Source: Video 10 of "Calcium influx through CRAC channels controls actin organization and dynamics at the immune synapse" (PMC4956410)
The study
The authors let Jurkat cells (a human T cell line) spread on coverslips coated with anti-CD3 antibody, forming a contact that resembles an immune synapse, and test how calcium entry relates to actin in that contact.

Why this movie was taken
To follow marked actin in one cell with and without extracellular calcium. The cell expresses F-tractin-P-tdTomato (F-actin label, used to choose regions) and photoactivatable GFP-actin, which fluoresces after a 405 nm pulse. Freed monomers diffuse away quickly, so a lasting bar reports filaments. Small bars (about 1 by 3 µm) were activated in the lamellipod (outer zone) and lamella (next zone inward). Left, "2 Ca": 2 mM extracellular calcium. Right, "0 Ca": the same cell, activated again about 2 min after calcium removal. Colour is pseudocoloured intensity, apparently of the GFP-actin. The caption says TIRF, but the text and matching figure say widefield for this signal. Images every 2 s, played 6x; no clock; scale bar 5 µm.

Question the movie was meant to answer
How do the position and brightness of the marked actin behave over time in each calcium condition?

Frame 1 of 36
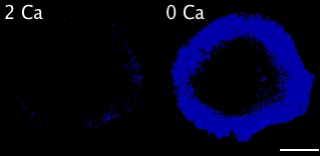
This Jurkat cell has flattened onto anti-CD3, which engages its T cell receptors. In T cells, that signal empties ER calcium stores and opens Orai1 channels through STIM1, so removing extracellular calcium stops the entry. In such contacts, Arp2/3-branched filaments grow against the membrane in the outer lamellipod and flow inward. Many disassemble near the lamella, where formin-built arcs and myosin II carry the flow on toward an actin-poor centre. Freed monomers return to the edge. A photoactivated bar separates these processes: its displacement reports flow, and its fading mainly reports filament disassembly, once bleaching is allowed for. The experiment asks whether calcium entry alters either one.

No bar is visible yet in either condition, so both panels appear to precede the pulse. With calcium, the GFP-actin is almost entirely dark, with only scattered signal along the periphery. Without calcium, the same cell already has a broad, faint peripheral ring around a dark centre. This is probably actin activated in the first run, released as monomer and rebuilt into filaments around the whole edge. The ring outlines the actin-rich zone, but it should be read as a raised baseline, not as evidence that calcium removal increased F-actin.

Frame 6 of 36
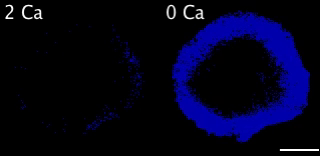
Still no bar in either condition, so these roughly 10 s extend the pre-pulse baseline. Without calcium, the cell keeps its peripheral ring of GFP-actin. If that ring is filament actin left from the first run, as seems likely, its persistence is probably a balance: filaments flow inward and disassemble while labelled monomers are added again at the edge. Evenly spread label cannot show that flow, which is why a local bar is needed.

The edge itself is still active. A small point on one side of the calcium-free cell pulls back by roughly half a micrometre and rounds off, while another projection persists. This looks like local remodelling of the lamellipod, with inward flow or contraction briefly outpacing growth, not retraction of the whole contact. A faint interior spot and the sparse signal around it also weaken, through filament loss, bleaching or a small drop below the display threshold. With calcium, the scattered edge signal only flickers.

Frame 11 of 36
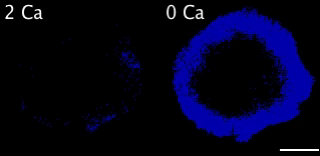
The calcium-free cell is reshaping its lamellipod, so assembly and retraction at the edge both continue without calcium entry. On the flank, a blunt shoulder advances steadily by roughly 0.6 µm in 10 s (about 0.06 µm/s) and sharpens into a point, while the corner just beside it pulls back by as much, about 0.5–0.8 µm. The opposite margin hardly moves, the upper arc creeps out by a few tenths of a micrometre, and the contact area changes by only about 1%. This is therefore local exchange of growth and retraction, not drift or spreading of the whole cell.

Probably, branched-filament growth against the membrane outpaces inward flow at the point and falls behind it at the corner; edge position alone cannot separate growth from flow. GFP-actin fills the new tip, as expected if recycled labelled monomers are being added there, although diffusing monomer could contribute.

No bar has appeared in either condition, so flow and disassembly remain unmeasured. With calcium, the sparse peripheral signal only flickers, too dim to define the edge, so protrusion cannot be compared between conditions.

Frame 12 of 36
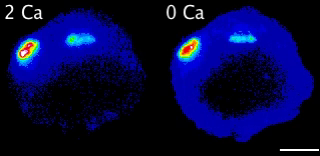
The 405 nm pulse has now marked actin in both conditions, so flow and turnover can be followed from here. Each run has two bars: a bright one just inside the margin, in the lamellipod, and a dimmer one about 3.5–4 µm inward, in the lamella. The lamellipod bar's extra brightness fits its dense branched network, although unequal activation could contribute. Both bars look similar with and without calcium, but peak brightness depends on the remaining unactivated GFP-actin and the pulse dose, so only later fading relative to this start is informative.

With calcium, GFP-actin also appears faintly well beyond the bars within one 2 s interval, strongest on the activated side. That is far too fast for filament flow, so it is probably freshly activated monomer diffusing away. Without calcium, the dim signal likewise encroaches on the dark centre. This spread supports the earlier idea that the calcium-free ring is label redistributed from the first run. One frame cannot yet show bar movement.

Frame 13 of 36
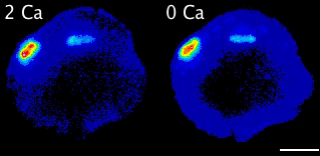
Labelled actin subunits are escaping the bars and spreading through the cell. With calcium, GFP-actin now appears faintly along the margin far from the bars, more than 10 µm away, making much of the cell outline visible. Inward flow in these contacts is typically around 0.1 µm/s or less, so it could carry filaments only about 0.2 µm in 2 s; diffusing monomer is the likely carrier. The signal builds more at the margin than in the centre, probably because monomers are starting to join growing filaments there, although an actin-poor centre would also look dark. This strengthens the view that the calcium-free ring came from the first run; that ring barely changes now.

All four bars dim slightly, as expected from monomer loss with some bleaching, so this first drop should not be read as filament disassembly alone. What remains is probably mostly filaments. Neither bar has clearly moved in either condition, so no calcium effect can be judged yet.

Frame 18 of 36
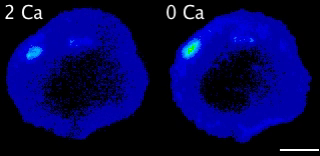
The lamellipod network is now flowing inward and losing labelled actin, and both happen faster with calcium. There, the outer bar has moved about 0.8 µm toward the centre in 10 s (roughly 0.08 µm/s), while the nearby margin moves little. New filaments are therefore probably filling the space behind it, with edge growth balancing flow. Without calcium, the bar shifts only about 0.3 µm and remains clearly brighter, although the two started at similar intensity. Calcium entry probably promotes both flow and filament disassembly, but asymmetric fading could exaggerate the displacement, and the calcium-free baseline props up brightness slightly.

The lamella bars fade to faint bands at much the same pace. With calcium, the band has shifted inward by about 0.2 µm; without it, by 0.1 µm or less, a difference still too small to trust.

With calcium, GFP-actin now rings the whole cell evenly, strongly supporting a first-run origin for the calcium-free ring. Without calcium, the rim itself is brightening in patches, including a strip along the far margin, probably because released subunits are joining filaments across the outer zone. The earlier flank tip has blunted and pulled back about 0.4 µm while the hollow beside it fills.

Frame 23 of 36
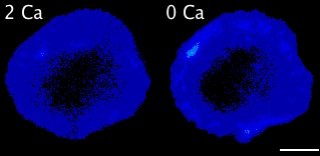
With calcium, the lamellipod network keeps flowing inward and disassembles almost completely. The outer bar's remnant advances about 0.8–1 µm over 10 s (0.08–0.1 µm/s), approaching the lamella as it shrinks to a few spots. This steady travel makes asymmetric fading alone less likely, though the shrinking remnant may still overstate speed. Without calcium, the bar moves only about 0.3 µm and remains an elongated band near its starting margin, about as bright as the calcium bar was 8 s earlier, although its raised baseline helps. Calcium probably speeds both flow and filament disassembly, perhaps through cofilin or gelsolin, which this label cannot identify; faster flow could also simply bring filaments sooner to where they disassemble.

The lamella moves too: with calcium, its faint band has now shifted inward by about 0.6 µm since the pulse (roughly 0.03 µm/s, slower than the lamellipod). Without calcium, it hardly moved before blending into the background.

Without calcium, GFP-actin keeps accumulating in patches around the outer rim and in the marginal projection, probably through recycled subunits joining filaments, while the far flank pushes out by up to 0.6 µm. With calcium, the rim stays nearly even.

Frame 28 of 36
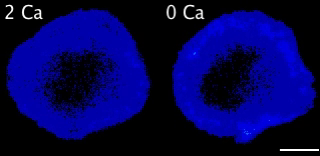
The last marked filaments are now being lost in both conditions, about 12 s later without calcium entry at matched brightness. With calcium, the outer bar's remnant blends into the surrounding lamella within about 6–8 s, and the faint lamella band is gone too. Without calcium, the outer bar shrinks steadily to a small spot that has travelled less than 1 µm in all, about half as far as the calcium bar before it was lost. So disassembly continues without calcium entry but probably runs slower, though the raised baseline may prolong the visible signal.

The calcium-free remnant shifts inward by about 0.3–0.4 µm, but the nearby margin also retreats about 0.2–0.3 µm and the bar is shrinking, so little of this is clear flow relative to the edge. It still lies in the outer zone.

Without calcium, GFP-actin goes on building into patches around the rim and in the marginal projection, so recycled subunits are probably still joining filaments. The far flank pushes out about 0.5 µm there, and by about 0.3–0.4 µm with calcium, so protrusion does not depend on calcium entry. With calcium, the rim is more even and dims only on the pulsed side.

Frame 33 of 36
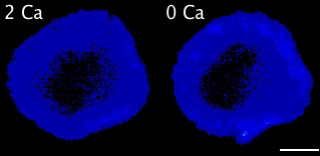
The last marked lamellipod filaments without calcium are now nearly gone: the outer bar's spot disappears within about 4 s, leaving only a faint patch like others around the rim. The lamellipod still turns over without calcium entry, only later, so the delay supports slower rather than blocked disassembly, within the limits of its raised baseline.

Recycled actin is still being used in both conditions. With calcium, GFP-actin gradually builds into a strip several micrometres long just inside the margin, on the side away from the pulse. Bleaching cannot cause this local brightening, so monomers are probably joining filaments there, although local crowding or thickening could contribute. The rim is therefore no longer as even as at the previous note.

Without calcium, the ragged flank smooths mainly by retraction: the larger of its two tips draws back by about 0.6–0.7 µm and the other by about 0.3 µm, while the notch between them fills only slightly. Inward pull, or flow outrunning growth, therefore now dominates where the lamellipod had just advanced. A GFP-actin-rich strip borders this flank, and the marginal projection persists.

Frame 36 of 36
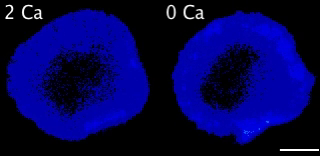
With the marked bars gone, the cell is left reusing their subunits, and its calcium-free edge is still remodelling. The flank that had just smoothed pushes out a new point by about 0.3 µm within 4 s, while the margin beside it draws back by roughly 0.2–0.3 µm. Local filament growth and inward pull therefore still alternate here, making the earlier smoothing a passing phase. GFP-actin also spreads modestly along the base of the marginal projection, probably in a persistent filament-rich patch.

With calcium, the strip inside the margin persists without clear travel, and the dim centre stays about the same size.

Overall, the lamellipod bar moved inward at about 0.08–0.1 µm/s with calcium but nearer 0.03 µm/s without it, where it also reached the same low brightness about 12 s later. The lamella bar moved inward at about 0.03 µm/s with calcium and barely at all without it, although both faded at a similar pace. Released actin meanwhile built up more around the calcium-free rim. This supports calcium entry speeding flow in both zones and turnover in the lamellipod, although one cell tested in sequence, with a raised second baseline, cannot establish the mechanism.

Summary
T cell receptor engagement keeps this contact's actin in constant turnover: filaments grow at the edge, flow inward and disassemble, and their subunits are reused. Before the pulse (0–20 s), the calcium-free run already carried a GFP-actin ring, probably label recycled from the first run, and its edge was still protruding and retracting. By 22 s, bars marked the lamellipod and lamella. Within 2–4 s, GFP-actin reached the margin more than 10 µm away, which is too fast for filament flow, so monomer probably carried it.

With calcium, the lamellipod bar moved inward by about 0.8 µm by 34 s and another 0.8–1 µm by 44 s, and was lost by about 50–52 s. Without calcium, it moved about 0.3 µm in each interval, stayed brighter and lost its last bright spot around 58 s. The lamella bars dimmed to faint bands by 34 s and were gone by about 44–50 s. GFP-actin then persisted along both rims to 70 s, probably in newly grown filaments, and built up far more around the calcium-free rim.

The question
The movie answers much of this for one cell. In the lamellipod, marked actin moved inward at roughly 0.08–0.1 µm/s with calcium and about 0.03 µm/s without, part of which was retreat of the nearby margin. It also dimmed later without calcium: from similar starts (frame 12), equal brightness came about 8 s later midway and about 12 s later near the end. Calcium entry therefore appears to speed both flow and disassembly in the lamellipod, without being essential for turnover there. Faster flow may itself hasten loss by carrying filaments sooner to where they disassemble.

In the lamella, the bar moved inward about 0.6 µm in 22 s with calcium (roughly 0.03 µm/s) but only 0.1–0.2 µm without it before it blended in, and both faded at a similar pace. This suggests that calcium also speeds lamella flow, less securely because the bands were faint. Formins incorporate modified actin poorly (PMC5560663), so this label may miss much of the arcs.

A fixed run order, bleaching and the raised calcium-free baseline limit the comparison of brightness more than that of position.

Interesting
1. A concave stretch of margin beside the projection repeatedly gathers GFP-actin: with calcium before the pulse (frame 11) and late (frame 36), and without calcium from frame 18. It may be a stable actin bundle or a thicker fold. Confidence is high that the site recurs, low on the cause. Compare F-tractin with a volume dye, and label myosin II.

2. The calcium-free rim becomes broader-labelled and patchier after the pulse, while the rim with calcium stays nearly even apart from one strip. In the paper's Video 11 (two different cells), actin released at the centre first relabels a thin line at the edge with calcium but a broad outer band without it. Calcium may therefore confine assembly to the very edge, and slower flow and disassembly would also let label accumulate. Confidence is moderate in the pattern, low in the cause, because extra label raises the second run. Reverse the run order and restore calcium.

3. Released subunits seem to supply the whole rim, suggesting one shared monomer pool. Confidence is moderate, since thickness also shapes widefield signal. Repeat with non-polymerizable GFP-actin or Arp2/3 inhibition; rim enrichment should fall if it reflects assembly.

